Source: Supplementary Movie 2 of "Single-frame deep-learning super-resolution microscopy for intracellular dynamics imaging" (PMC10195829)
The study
The authors train neural networks to turn a single blurred fluorescence image into a super-resolution image (their method is called SFSRM), and apply it to films of organelles in live cells.

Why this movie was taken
It is the mitochondria example. Live Beas2B cells express Tomm20-mCherry, which labels mitochondria (magenta). No drug treatment is mentioned. Widefield (WF) images were taken on a Zeiss Elyra 7 at 100 frames per second, 15 W/cm2, in a 25.6 × 25.6 µm region, for 5000 time points. SFSRM images are computed from the WF images, not recorded separately. The movie has more than one layout: it opens on a single large field and ends on four panels, with WF and its segmentation (Seg, filled magenta outline) above, SFSRM and its segmentation below. A clock in seconds is printed; it may restart or change speed between parts. Scale bar 2 µm in both layouts seen.

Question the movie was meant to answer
What do mitochondria do over short times in a live cell, and how do the WF and SFSRM images and their segmentations compare?

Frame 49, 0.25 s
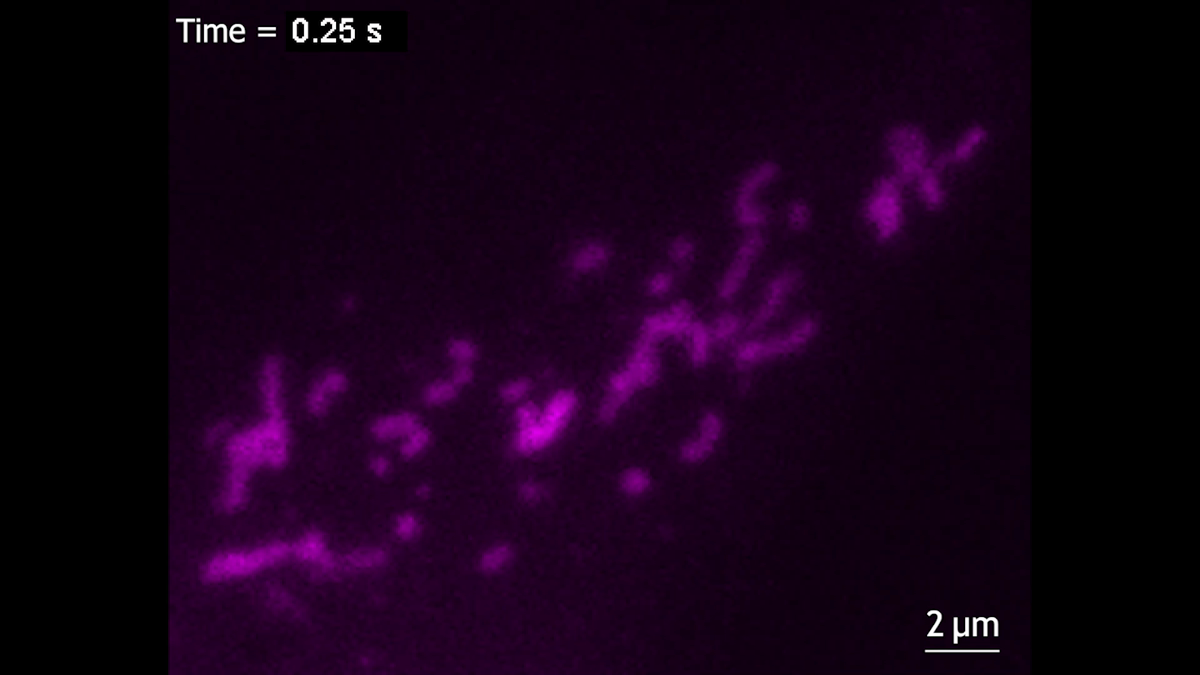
This Beas2B cell, from a human bronchial epithelial line, holds its mitochondria as a mixed population of separate dots, short rods and a few longer or branched tubules. Tomm20-mCherry marks the outer membrane, where Tom20 serves as a receptor for proteins being imported, so the signal reports mitochondrial shape and position but not membrane potential or ATP output.

In mammalian cells generally, kinesin and dynein carry mitochondria along microtubules, while mitofusins and OPA1 fuse them and Drp1, often at ER contacts, divides them. Transport and thermal jostling can show within seconds; a division or fusion is rarer, and proving one needs ends that stay separate or joined. The 100 Hz imaging probes this fast regime, and asks whether sharper images separate neighbours that blur merges.

At 0.25 s the organelles lie in a diagonal band, many of the rods roughly parallel to it, which probably reflects the cell's long axis and its microtubules, neither of which is labelled. Dots about 0.7 µm across lie beside tubules several micrometres long. The bright V-shaped body could be one bent mitochondrion or two overlapping, because blur fills in the membrane outline. Dots may likewise be tubules seen end-on, so one frame cannot establish recent fission or stress.

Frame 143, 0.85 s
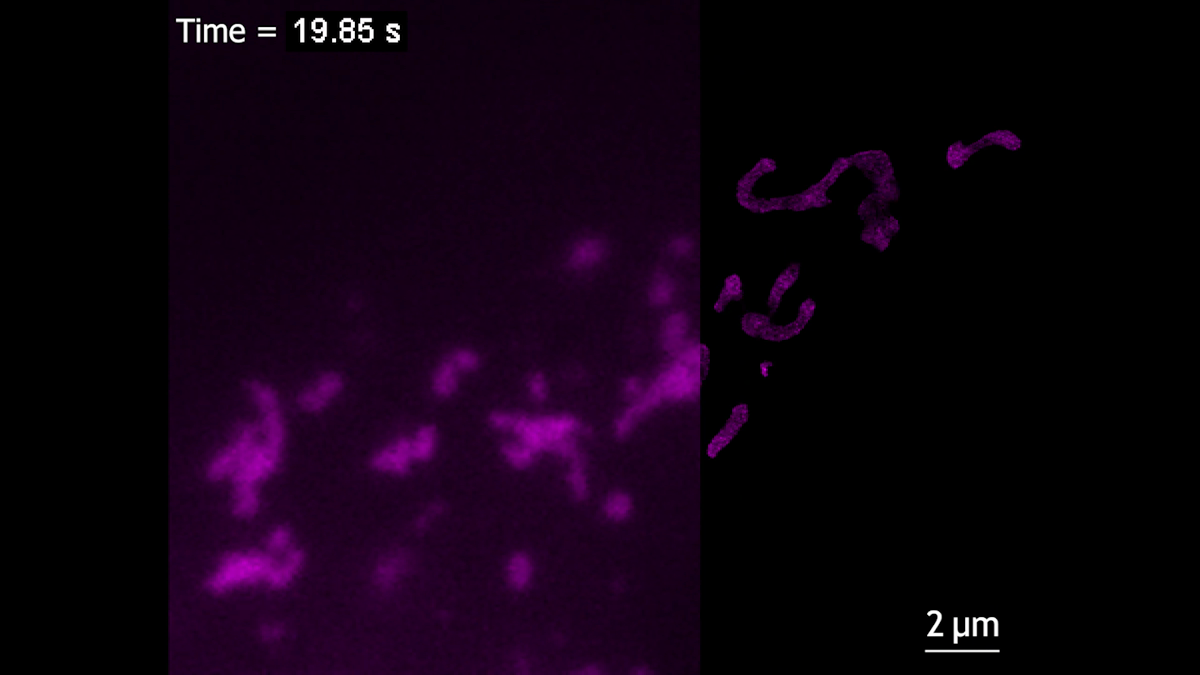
Over these 19.6 s by the printed clock, the mitochondria mostly bend, pivot and swap contacts, and travel little. One round mitochondrion barely moves and another shifts about 0.8 µm, a net 0.04 µm/s. That is slow beside sustained motor runs in other cells (often 0.1-1 µm/s), so jostling, tethering or short opposed pulls are more likely.

A hooked tubule meets the curved mitochondrion below it by 3.55 s, separates by 6.90 s, reconnects around 10-14 s, then swings away. By 19.85 s it looks continuous with its outer neighbour. Such brief, reversible joining suggests touching or overlap; the last link could be fusion, but SFSRM infers it from blurred input and Tomm20 cannot show matrix mixing.

The long tubule nearest the cell's lower edge shortens from about 5 to 2.7 µm as gaps open by 6.90 s. By about 14.4 s a short body at the remaining rod's tip has joined it as a bent arm, visible in WF itself, so contacts re-form here as well as break. Fission followed by re-fusion is possible, but so is sliding apart or leaving focus. The V-shaped body spreads into several arms, favouring overlapping mitochondria.

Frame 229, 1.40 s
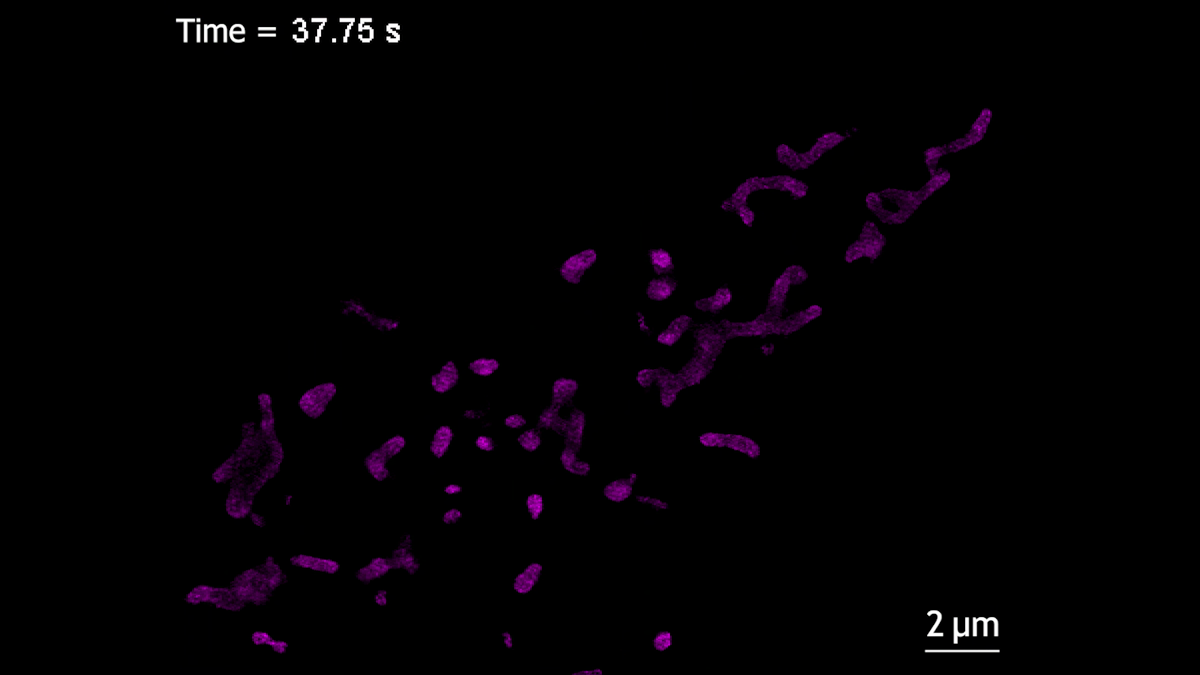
The mitochondria keep jostling in place, but now several pairs part and stay apart, which is what fission would look like. Left of centre, one elongated mitochondrion stretches into a dumbbell by 22.75 s and is two bodies by 26.10 s, still separate at 37.75 s with centres about 1.5 µm apart. A two-lobed neighbour also splits by 22.75 s. Both gaps open in the WF image, so SFSRM did not create them. Drp1 constriction is possible, but two touching mitochondria sliding apart would look the same. The many extra dots at 37.75 s mostly reflect SFSRM replacing WF, not a wave of fragmentation.

The hooked tubule is separate from its outer neighbour again from about 20.7 s, rejoins a shorter neighbour for about 2 s around 29.4-31.5 s, then joins and parts repeatedly before 37.75 s. These links are probably contact or overlap, not lasting fusion. The branched body joining several tubules at 37.75 s needs the same caution. A rod near the lower edge swings roughly 60° after 34.85 s with little net travel, consistent with a loosely held organelle pushed or pulled at one end.

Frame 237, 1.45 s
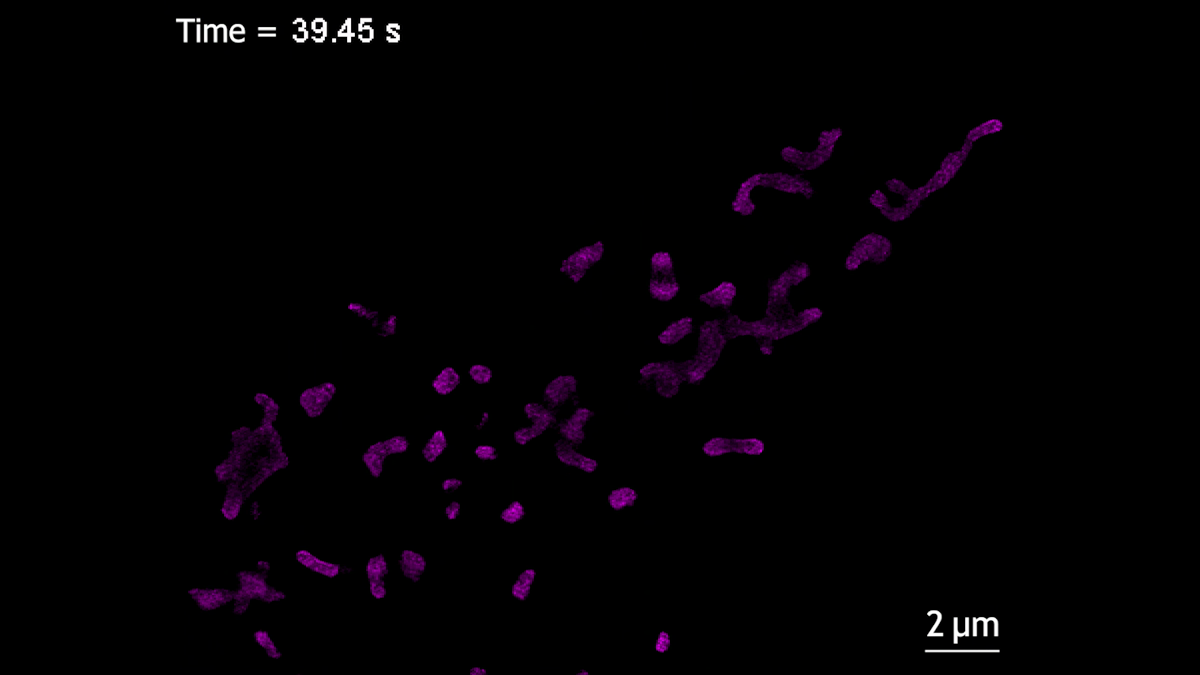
The mitochondria keep trading contacts within about a second, faster than lasting fusion or division could be established. At the outer end of the band, a second hooked tubule, farther out than the first, looks linked to the outermost rod at 37.75 s, parted at 38.60 s and continuous again at 39.45 s, so repeated touching or overlap is the likelier reading here too. The central branched cluster resolves into four short bodies by 39.45 s, again favouring small overlapping mitochondria over one network. A stacked round pair above the cluster gains a faint bridge. Because SFSRM infers each shape from a blurred image, weak bridges and the threads that come and go are poor evidence for fusion or division.

One round mitochondrion below the cluster moves about 0.6 µm in two similar steps, roughly 0.35 µm/s, while nearby ones shift much less. That rules out whole-field drift and fits a brief motor-driven run, though two steps cannot prove it. The bent rod to the right straightens in place, showing how flexible these organelles are.

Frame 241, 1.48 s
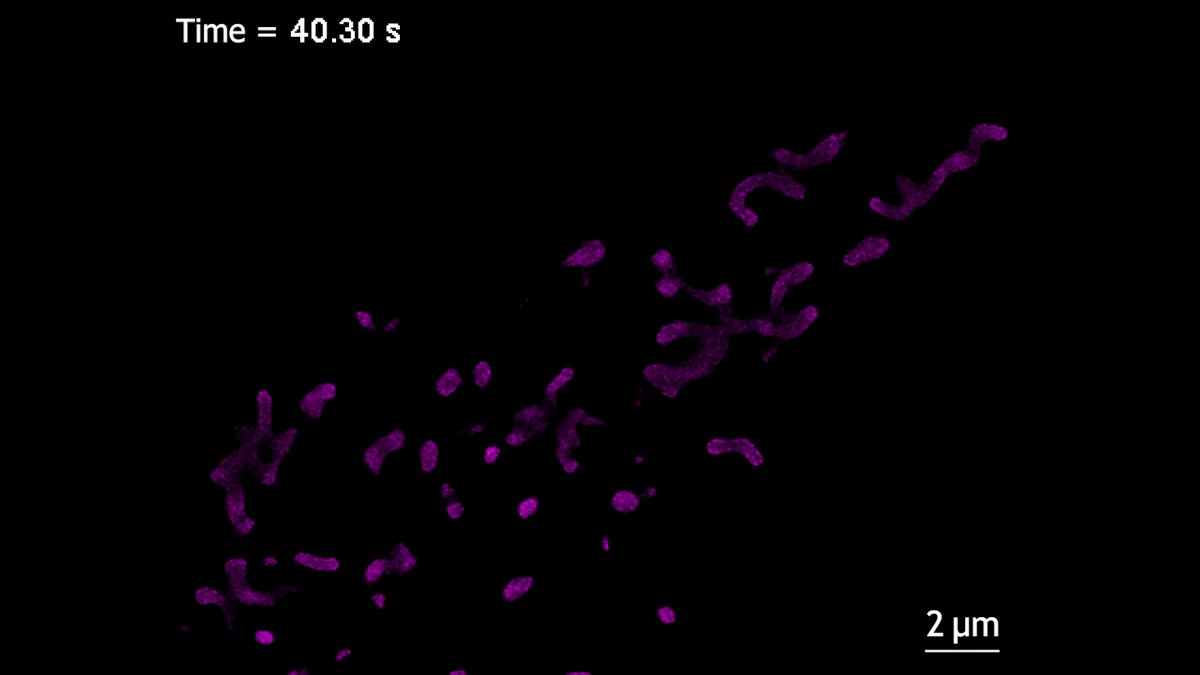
The mitochondria keep flexing and regrouping, and one small oval near the cell's lower edge makes the clearest run. It moves about 0.75 µm toward the band in two same-direction steps, roughly 0.9 µm/s, while its nearest neighbour mainly rotates. A brief motor pull along a microtubule is likely, though two steps cannot prove it.

The rod that had straightened bows again, so its bending is reversible, as expected of a flexible tubule under small changing forces. The outer hooked tubule stays continuous with the outermost rod while the outer tip curls; this link has outlasted some earlier ones, but 0.85 s is still too short to establish fusion.

The four bodies I counted in the central cluster reconnect by 39.85 s and become two groups by 40.30 s, so that count was not secure. Lower in the band, a two-lobed rod thins and a fragment separates as its main body meets a neighbour. Fission is possible, but that neighbour dims and returns, suggesting a focus shift, and SFSRM could misplace faint links.

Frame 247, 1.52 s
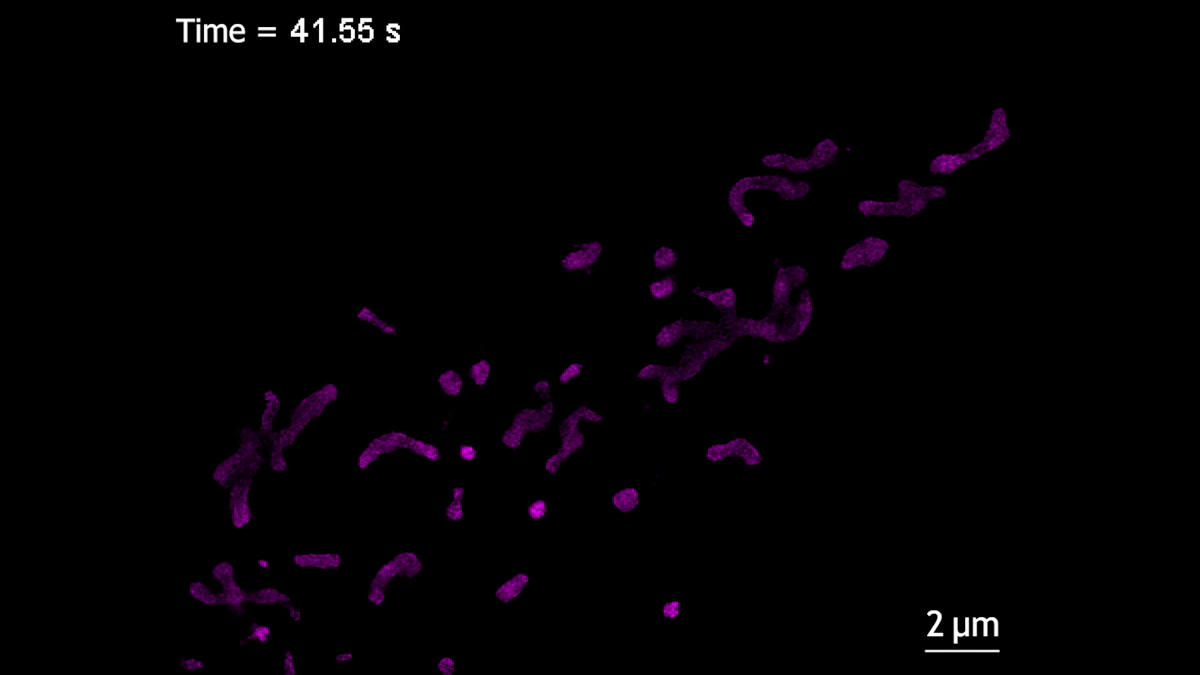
The mitochondria keep touching and parting, and three new joins favour bent or overlapping tubules over a burst of fusion. Two short bodies left of centre become one arch by 40.70 s with their ends nearly in place, then the arch flattens to about 2 µm across. A single tubule whose middle returned to focus is the simplest explanation, though fusion is possible. Beside it, a rod gains a thickening link to the branched cluster at the left.

Lower down, the small fragment rejoins the two-lobed rod by 40.70 s and they form a smooth curved rod by 41.55 s. That weakens my earlier fission suggestion. The outer hooked tubule's link lasts through 41.10 s but is open by 41.55 s, again favouring contact over fusion.

One small bright mitochondrion right of the arch moves about 0.5 µm, almost entirely between 40.70 and 41.10 s, then stops. This could be a brief motor pull or the sudden release of a tether.

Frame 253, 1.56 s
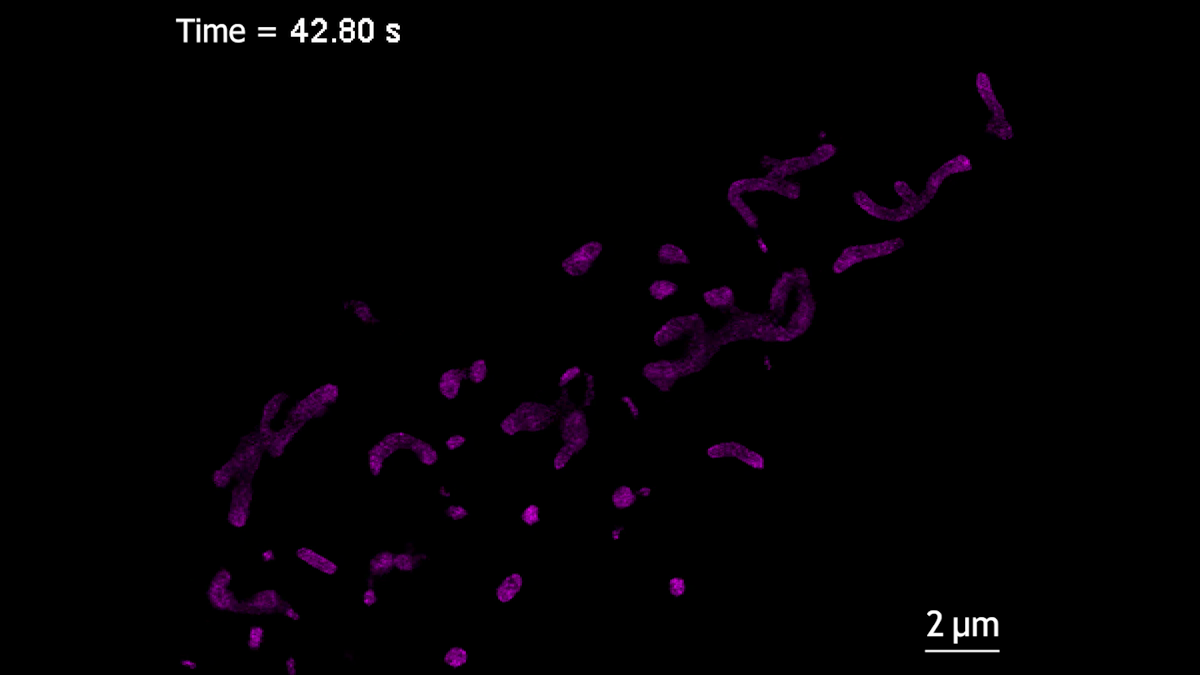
The mitochondria keep exchanging contacts, most clearly at the outer end of the band, where two new joins appear together. By 41.95 s the inner end of the outermost rod looks parted from its outer half and continuous with the outer hooked tubule, which lengthens to about 3 µm. At the same time the inner hooked tubule joins its own outer neighbour. Both arrangements hold to 42.80 s while the shortened rod pivots and slides outward. Fission and fusion would look like this, but crossing tubules that slide past each other need neither.

Lower down, the smooth curved rod breaks up again by 41.95 s and its small fragment trails a faint thread, so the rejoining I used against fission was not stable evidence either way. In mid-band, a faint arch links two bodies at 41.95 s and is broken by 42.35 s, probably a looped tubule crossing the focal plane.

The small mitochondrion that ran toward the band before resumes in the same direction after a pause, moving about 0.6 µm at roughly 0.75 µm/s, then stops by 42.35 s. Stop-and-go travel along one line fits motors on a microtubule.

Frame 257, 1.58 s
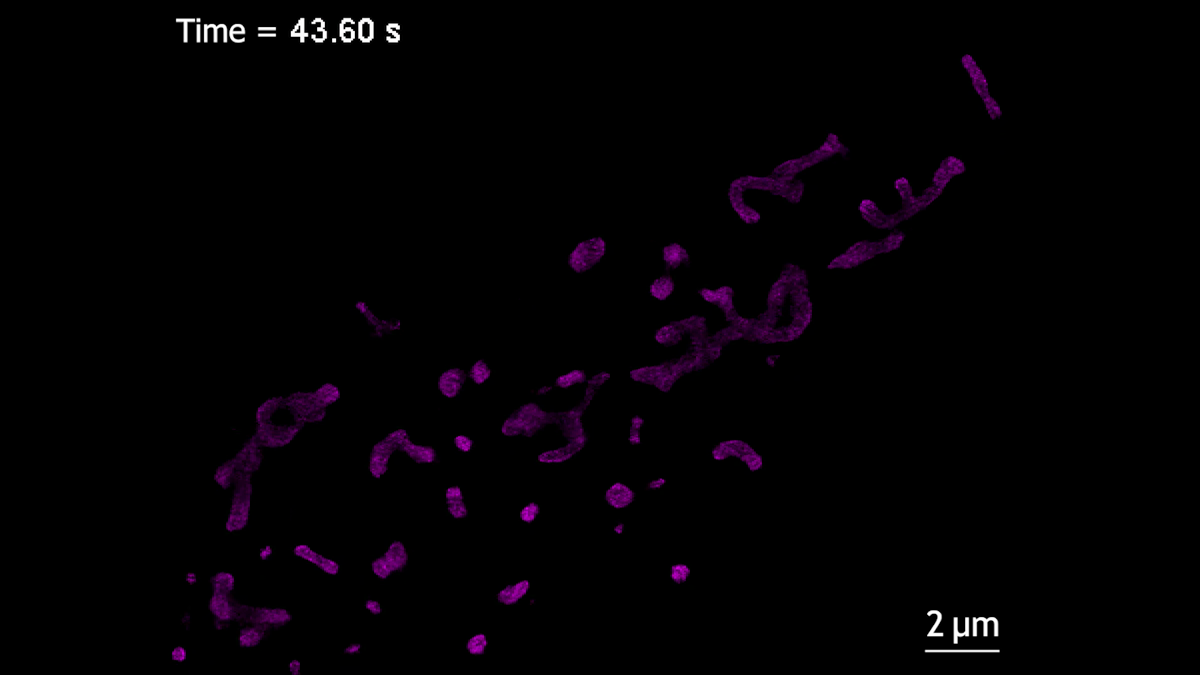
The mitochondria keep flexing and regrouping, and a few now travel. The outermost rod shifts a further 0.7 µm outward and to one side in two same-direction steps, roughly 0.8 µm/s, continuing the slide that began near 42 s, while the outer hooked tubule does not follow. This fits a motor pull on that rod. The tubule's new join to the rod's former inner end has now lasted about 1.6 s, as has the inner hooked tubule's join, so real fusion gains some support, though crossing tubules remain possible.

At the inner end of the band, the side arm of the branched cluster bends back against its longer arm by 43.20 s and still encloses a ring at 43.60 s. Tip-to-side fusion would close such a loop, but overlap would too. In mid-band, two bodies look continuous by 43.20 s, then the lower arm curls inward as a thin upper strand swings free of a small oval. The two-lobed rod pivots steeply and compacts, its fragment still separate, probably tilting as an already detached body.

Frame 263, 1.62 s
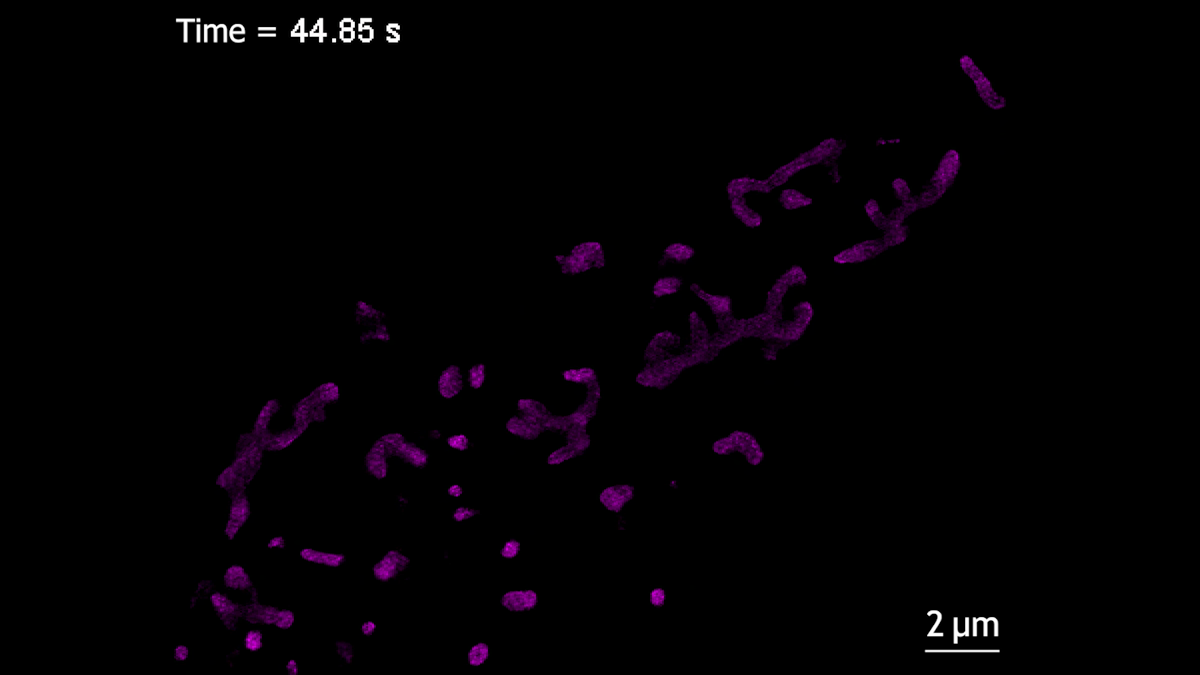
A few small mitochondria now make fast, directed runs while the tubules keep regrouping, and one reverses. The small mitochondrion near the lower edge, which had travelled almost 2 µm toward the band since 39.45 s, pauses until about 44.05 s, then heads back toward the edge, covering about 0.95 µm by 44.85 s. Kinesin and dynein can pull the same mitochondrion opposite ways (PMC8319186), so a switch of motors is likely, though a change of track is possible. Another, below the mid-band cluster, barely moves until 44.05 s, then travels about 1 µm toward the edge in two similar steps at roughly 1.3 µm/s. Larger neighbours shift little, so drift is unlikely.

A short rod below the arch kinks and narrows at 44.05 s and is two bodies by 44.45 s, still apart at 44.85 s. That order fits Drp1 fission, but 0.4 s of separation is too brief to exclude touching neighbours.

At the inner end, the ring opens by 44.05 s and its side arm swings away, so its closure was probably contact, not fusion. Mid-band, the upper strand meets the small oval again by 44.85 s. Farther out, the outer hooked tubule joins the rod below it by 44.45 s. Overlap remains possible for both.

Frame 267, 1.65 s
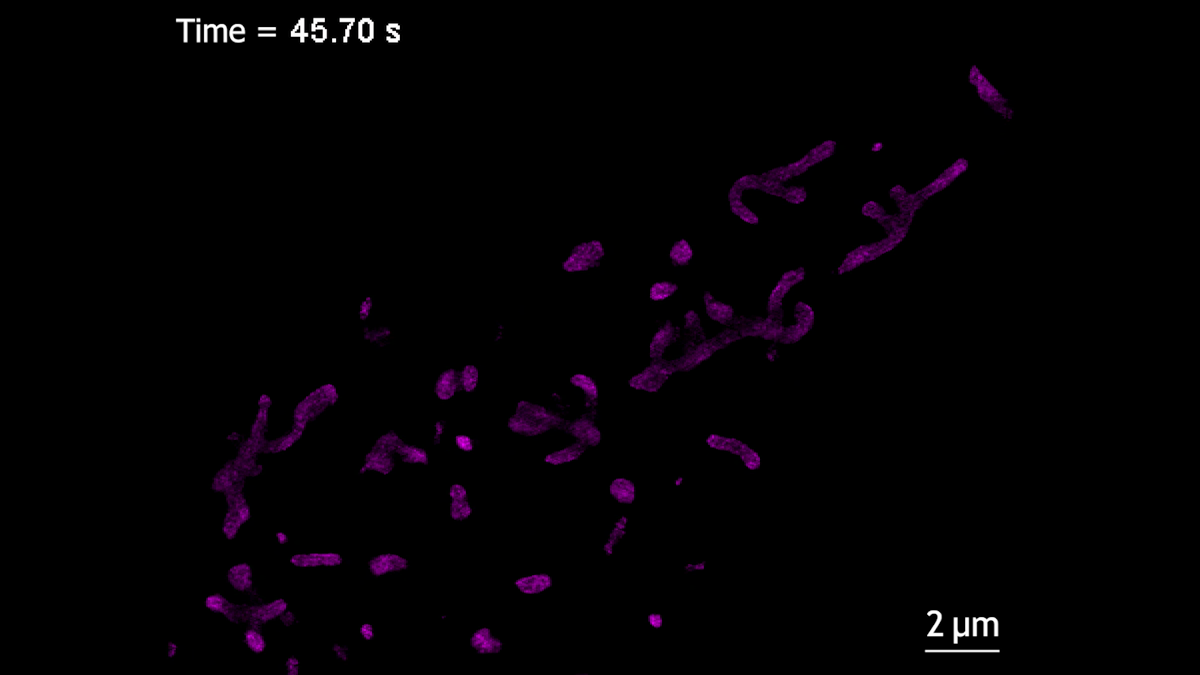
The mitochondria keep making and breaking contacts. The two small bodies that parted beside the arch meet again by 45.30 s and form a dumbbell by 45.70 s, so my tentative fission reading now looks weaker: they may be a touching pair, or one mitochondrion whose middle briefly left focus.

In mid-band, the long branched tubule breaks at 45.30 s and is continuous by 45.70 s, too quickly for that gap to count as division. The cluster's curled upper arm thins steadily until only a faint trace links its tip, through stretching or tilting out of focus. Farther out, a small oval beside the inner hooked tubule becomes its side arm by 45.70 s. It had looked attached there before 44.85 s, so this is another reversible link, by contact or overlap.

The small mitochondrion that reversed near the lower edge keeps going, about 0.65 µm more by 45.30 s at roughly 1.5 µm/s, then stops. Its return run of about 1.5 µm leaves it within about 0.7 µm of where its trip toward the band began, which fits motors working both ways along one track. Another disappears as a new body appears over 2 µm away; focus changes are likelier than a run of about 5 µm/s.

